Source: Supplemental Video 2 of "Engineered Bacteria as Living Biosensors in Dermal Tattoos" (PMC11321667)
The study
The authors enclose engineered E. coli in micron-scale alginate hydrogel beads (microgels) made by droplet microfluidics, and test them as fluorescent sensors of chemical and temperature cues, in buffer and after tattooing into a skin mimic.

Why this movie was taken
It belongs to the tests of a chemical cue on microgels in medium, before tattooing. It is captioned as one microgel given 0.1 mM IPTG, a small molecule used as a model biomarker. The methods describe the IPTG strain as BL21-DE3 with IPTG-inducible T7 polymerase and a plasmid carrying dasherGFP under a T7 promoter; the matching experiments were at 30 °C. Green is GFP made inside the bacteria; the gel itself is not labelled. Fluorescence microscopy, one panel. The printed clock (h:min:s) runs from 0 to 2 h over 25 frames, about 5 min apart. Scale bar 20 µm. Unsure: the supplement's strain table seems to list this video under a temperature-responsive DH5α strain, and another video of similar format shows a heated microgel; the caption is followed here.

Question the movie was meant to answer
Does the GFP signal of bacteria held in a microgel change over time with IPTG present, and if so, where and when?

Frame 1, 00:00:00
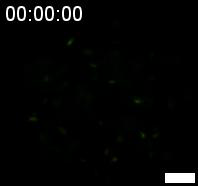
The living parts here are single E. coli cells held in an alginate bead, a porous hydrogel that traps bacteria but lets small molecules such as IPTG, nutrients and oxygen diffuse through. As described, the cells carry a relay. IPTG enters and pulls the Lac repressor off DNA, the cell makes T7 RNA polymerase, and that polymerase transcribes the dasherGFP gene from its T7 promoter. Signal must therefore lag behind the inducer, because polymerase, message and protein are made in turn and the GFP chromophore then needs oxygen to mature. The movie asks whether, when and where trapped cells light up. IPTG should cross a bead this size in seconds to a minute or so, so a slow rise would reflect expression or growth more than delivery.

At time zero the circuit is essentially off. About a dozen faint, separate, short rod-like spots lie scattered over a region about 100 µm wide, probably the bead's extent since the gel is unlabelled, with no colonies. The few brighter cells probably hold GFP from leaky expression, known for T7 systems, though autofluorescence or focal position could contribute. Darker cells may be present but unseen. If the strain is really the temperature-responsive one, the trigger would be heat.

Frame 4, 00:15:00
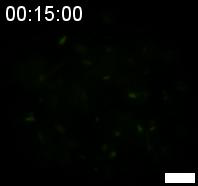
The bacteria are still in the lag before reporter output. After 15 minutes the same scattered cells carry the signal, and none has clearly brightened or divided. A faint haze appears among the cells by 5 minutes, peaks at 10 and is already receding at 15, so it behaves like settling focus or background and not like induction. If the IPTG relay is running, IPTG has probably already reached the cells, which would now be building T7 polymerase and the first GFP message and protein, much of it not yet fluorescent. A silent circuit would look the same at this stage.

One bacterium or row of bacteria in the upper left already forms a very faint streak roughly 15 µm long, near the limit of detection. Some cells therefore probably entered the experiment as chains or filaments, before any reporter rise.

The cells shift together by up to about 5 µm, most of it in the first five minutes, and turn about three degrees in common. That fits a bead drifting and rotating as one body, and supports the idea that the alginate holds its bacteria in place, since none swims away on its own. Small brightness changes in single cells may therefore reflect a shift in focus.

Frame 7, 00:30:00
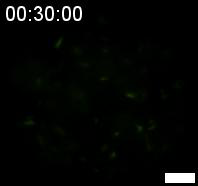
The bacteria are still waiting on reporter output, although the wait may be ending. The same scattered cells carry the signal; the bead's faint glow keeps sinking until 25 minutes, then rises by about a tenth at 30 minutes, too little to separate from flicker on its own. Any dasherGFP being made is either too little or not yet mature enough to stand out. Polymerase, message, protein and chromophore follow one another in this relay, so half an hour of silence is not evidence of a failed circuit.

At least one trapped cell is probably growing already. The bright rod at the bead's upper-left edge lengthens from about 5.4 to 6.9 µm while its apparent width stays near 3 µm, which a loss of focus would not do, though a slow change of tilt could contribute. The rod near the bead centre changes by less than the scatter between frames, and no cell has clearly divided.

The cells again move together, by up to about 3 µm, turning roughly two degrees as one body. The gel therefore still holds them in place while the bead rotates slowly.

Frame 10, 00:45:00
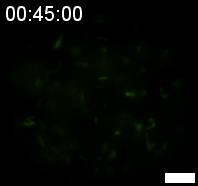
The bacteria have left the lag. Signal across the bead rises in every frame since 30 minutes, by about a fifth to a quarter each five minutes, and is now about 1.8 times its 30-minute level. Still faint in absolute terms, it is what early dasherGFP maturation would look like, and a steady compounding rise is not frame-to-frame flicker. The bright cell right of the bead centre is stronger, and the dim cells left of centre, near the right edge and at lower right have nearly doubled. Centre and rim gain together, with no front moving in, which fits the idea that inducer delivery is not the limit.

Elongation is also convincing. The central rod stretches from about 4.6 to 6.1 µm at nearly constant width, while the rod at the upper-left edge changes more slowly, from about 6.9 to 7.4 µm. These trapped cells are therefore probably growing, although none has clearly divided. A rod that lengthens by a third while bead signal nearly doubles suggests that growth alone does not make the rise. The bead moved by less than 1 µm, so drift explains less of the change than before.

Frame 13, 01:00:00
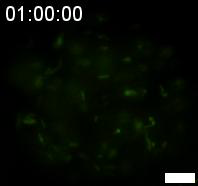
The bacteria are now switching on as a population: signal nearly doubles through the interval, in even steps of about a quarter per five minutes, and cells barely detectable at 45 minutes stand out at fixed places in the gel, notably near the left edge and upper left. These are probably resident cells whose maturing dasherGFP has crossed the detection limit. The upper-left thread supports this: it follows the line of the very faint streak seen there since the first minutes, so it was lit up more than newly built. The haze also builds, as expected if out-of-focus cells brighten too. Gains remain scattered and uneven, with no rim-to-centre wave, so differences in expression, growth or depth probably matter more than IPTG delivery.

Thin, sometimes curved threads about 10 µm or longer are now plain at upper left, left of centre and lower right. They could be single elongated cells or daughters held end to end by the alginate; no division is resolved. The central rod reaches about 7 µm, but it also looks wider, and the rod at the upper-left edge softens as the bead shifts by about 1 µm, so focus is changing and lengths are less certain than before. Added biomass may explain part of the rise, and the movie alone cannot prove IPTG is the trigger.

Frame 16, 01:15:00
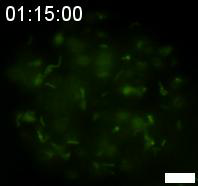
The bacteria are now accumulating reporter protein across the whole bead. Signal climbs by about a fifth every five minutes, to 1.8 times its level at one hour, in sharp cells and in the soft patches that are probably cells above and below focus. New rods and threads become visible beside the upper-left thread and near the lower edge, while brightening remains patchy from centre to rim. A smooth, sustained rise after a long lag is what the T7 relay should give, as polymerase already made keeps transcribing dasherGFP and the stable protein builds up. Signal has doubled about every 16 minutes since 45 minutes, much faster than E. coli divides at 30 °C, so reporter per cell must be rising and not just cell number.

The upper-left thread now reads as a continuous bent structure about 15 µm from end to end, and the one left of centre spans about 14 µm in two segments, perhaps daughters end to end. Growth confined by alginate could explain their shape, though brightening also reveals dim ends. The bead moves another 1 to 1.5 µm and the central rod blurs as another above it sharpens, so focus still matters and the blurred rods can no longer be measured. Opposite focus changes cannot easily explain the bead-wide gain.

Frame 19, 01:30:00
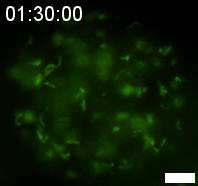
The bacteria are now growing and making reporter at once, and their growth is being bent by the gel. The upper-left thread is the best case: its ends stay about 15 µm apart while its middle opens from a bend into a small loop by 85 minutes. Added length with nowhere to go would buckle a cell or chain held by alginate. Left of centre, the upper segment gains a side branch, the hook at the left edge becomes more distinct, and two rods near the lower right form a V. The faint thread at the upper rim lengthens from about 8.7 to 10 µm. These shapes suggest daughters folding beside each other, the start of microcolonies, though no septum is resolved and strong T7 expression could instead delay division and produce filaments.

The dasherGFP signal keeps climbing smoothly in sharp cells and out-of-focus patches, by about a fifth every five minutes, to 1.7 times its level at 75 minutes. No single step stands out, so a change in illumination is not needed to explain it. The bead is now almost still, so focus drift explains little of this gain. Brightening still shows no inward front. Thread length rises by only about 15 percent in the same time, so biomass contributes but reporter per cell must still be increasing.

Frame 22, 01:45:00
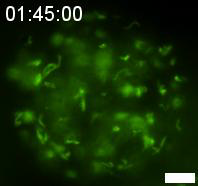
The bacteria are still building up reporter while growing against the gel, and they differ clearly in how strongly they glow. The dasherGFP signal rises by 60 percent across the bead, evenly through the interval. It is strongest in compact clusters right of centre and at lower right, and the cell near the right edge more than doubles above its surroundings. The tiny spot near the centre is still dim, yet it too rises above its surroundings, by about 1.8 times, in step with the bead. It is therefore a responding cell with a low level, perhaps small or out of focus, and not an inactive one.

Growth continues in place. The upper-left loop lengthens into a narrow lens, as if two strands were elongating side by side between anchored ends, and the lower-left V fills out toward a closed loop. The faint thread at the upper rim extends from about 10 to 12.4 µm and becomes a wave, while its brightness at any one point rises only about a tenth. Growth may be diluting its GFP, so length and expression need not rise together. Divisions remain unresolved, and brightening still shows no inward front: centre and rim reach a quarter of their final signal within about two minutes of each other, although out-of-focus light blurs that comparison.

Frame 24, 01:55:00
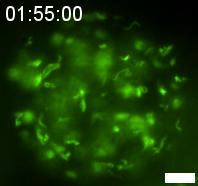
The bacteria are still accumulating dasherGFP with no plateau near two hours: signal gains about a third in these ten minutes, split almost evenly between the two steps. Sharp cells and out-of-focus patches both brighten, including those well inside the bead, so oxygen for chromophore maturation probably still reaches the interior. The cell-free field beyond the bead's lower right also lifts, in step with the bead, while the opposite upper-right corner stays nearly dark. That fits scattered light from glowing cells or from a neighbouring bead out of view better than a brighter lamp. The tiny central spot gains nearly 30 percent above its surroundings, close to the bead as a whole, so it responds at a low level.

Growth continues within fixed pockets of gel. In the upper-left lens, the strands thicken and reach further toward the upper anchored end; the upper-right cluster spreads into a branched zigzag; and a small curl beside the bright right-of-centre cluster becomes clearer. These fit confined chains or filaments folding into microcolonies, still without resolved septa. The wavy rim thread lengthens only slightly, from about 12.4 to 13.1 µm, and brightens by about a quarter, so with slower growth its GFP now builds up rather more.

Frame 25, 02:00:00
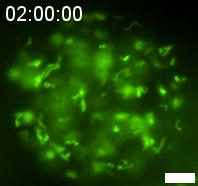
The bacteria are still accumulating dasherGFP when the movie ends, with no sign of a plateau. The last five minutes add about 15 percent, the largest amount added in any step, though the proportional gain has been shrinking from about 25 percent per step near 50 minutes. Output is therefore still rising, but no longer doubling as quickly: about every 24 minutes now against 16 earlier. Sharp cells and out-of-focus patches both gain. The cell-free field at lower right lifts by the same proportion while the upper-right corner stays nearly dark, so scattered or neighbouring light probably adds a local glow. The tiny central spot and the wavy rim thread are still dim but rising, so cells differ in level more than in whether they respond.

Growth in place continues slowly. The upper-left lens keeps its anchored ends and paired strands, and the curl beside the bright right-of-centre cluster is more distinct. A short rod near the top now looks like two spots, possibly daughters, but one frame cannot separate division from refocusing.

Overall, signal begins to rise at about 30 minutes, is plain by 45, and climbs throughout the bead without an inward front, while trapped cells grow into folded chains or filaments. The rim thread would need about 70 minutes to double in length, so growth alone cannot explain a signal that doubles in 16 to 24. That fits IPTG induction, but without an uninduced bead the movie cannot prove that IPTG, rather than heat or a change in leak, raised the output.

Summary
Alginate holds E. coli in place while letting small molecules through. By the caption, IPTG relieves Lac repression, the cells make T7 polymerase, and that polymerase transcribes dasherGFP. At 0 min only about a dozen cells glow faintly, probably from leak [lacUV5-driven T7 polymerase is leaky in BL21(DE3), PMC8474846] or autofluorescence. Until about 25 to 30 min output stays silent while the bead drifts and turns as one body. Signal then rises in every frame to 120 min, smoothly and without a plateau: it doubles about every 16 min up to 75 min, slowing to about 24 min at the end. The rise is patchy in level but starts together at centre and rim, so expression, growth or depth probably matter more than IPTG delivery. The cells also grow: threads bend, loop and fold into compact clusters, probably chains or filaments confined by gel. Growth is slower than signal, since the rim thread would take about 70 min to double in length, so reporter per cell must increase. Some "new" threads were there from the start: a faint streak marks the upper-left one by 5 min. Several early sharp cells are blurred by 75 min while others are sharp, so the focal plane shifted between about 50 and 75 min; afterwards the bead is almost still and the gain continues.

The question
Yes, GFP signal changes over time with IPTG reportedly present. It shows no lasting rise before about 30 min, is plain by 45 min, and ends about 30 times its 25-minute low, though that ratio is approximate because the first frames lie close to black. It rises in resident cells and clusters throughout the bead, unevenly, and the 30, 75, 105 and 120 min frames show this best. The movie answers when and where clearly. It only partly supports IPTG as the cause, because there is no uninduced bead. Two companion movies help. A tattooed bead given 1 mM IPTG shows the same lag and nearly the same climb, whereas a heated RNA-thermometer bead rises only about 2.6-fold after 20 min and levels off. This bead behaves like the IPTG one, which favours the caption. The strain table also contradicts the caption of the heated movie, so it is a weak guide. Growth alone is too slow to explain the rise; altered leak remains possible, and a local glow at the lower right is probably scattered light or a neighbouring bead.

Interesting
1. Growing cells buckle within fixed pockets. The upper-left thread is bent at 75 min and a paired-strand lens by 105 min, with its ends about 15 µm apart throughout. Gel confinement is likely; whether these are chains or filaments is unknown. In other hydrogels, E. coli makes branched, elongated colonies where mechanical restriction is low and rounder ones where cross-linking is added [PMC12152833]. A membrane dye and softer or stiffer alginate would test both.

2. Cells differ in level more than in whether they respond. The small central spot is still dim at 120 min, yet above its surroundings it rises about fourfold from 75 min, the same as the typical site. The rim thread brightens about 2.4 to 2.8-fold at any one point while growing from 8.7 to 13.7 µm, so its total may keep pace and growth may dilute its GFP. Low copy number, small size or depth could set the level. A constitutive second reporter, a viability dye and z-stacks would separate them.

3. Starting brightness is a poor guide to later output. The rod at the upper-left edge is among the brightest at 0 min but ends only moderately bright, though it also left focus. Cells left of centre, near the right edge and at lower right are barely visible at 30 min and end among the brightest. Among sites visible at 30 min, local brightness then and at 120 min shows no correlation. Leak therefore probably does not set the induced level; 3D lineage tracking with GFP normalised to cell volume, with and without IPTG, would test it.

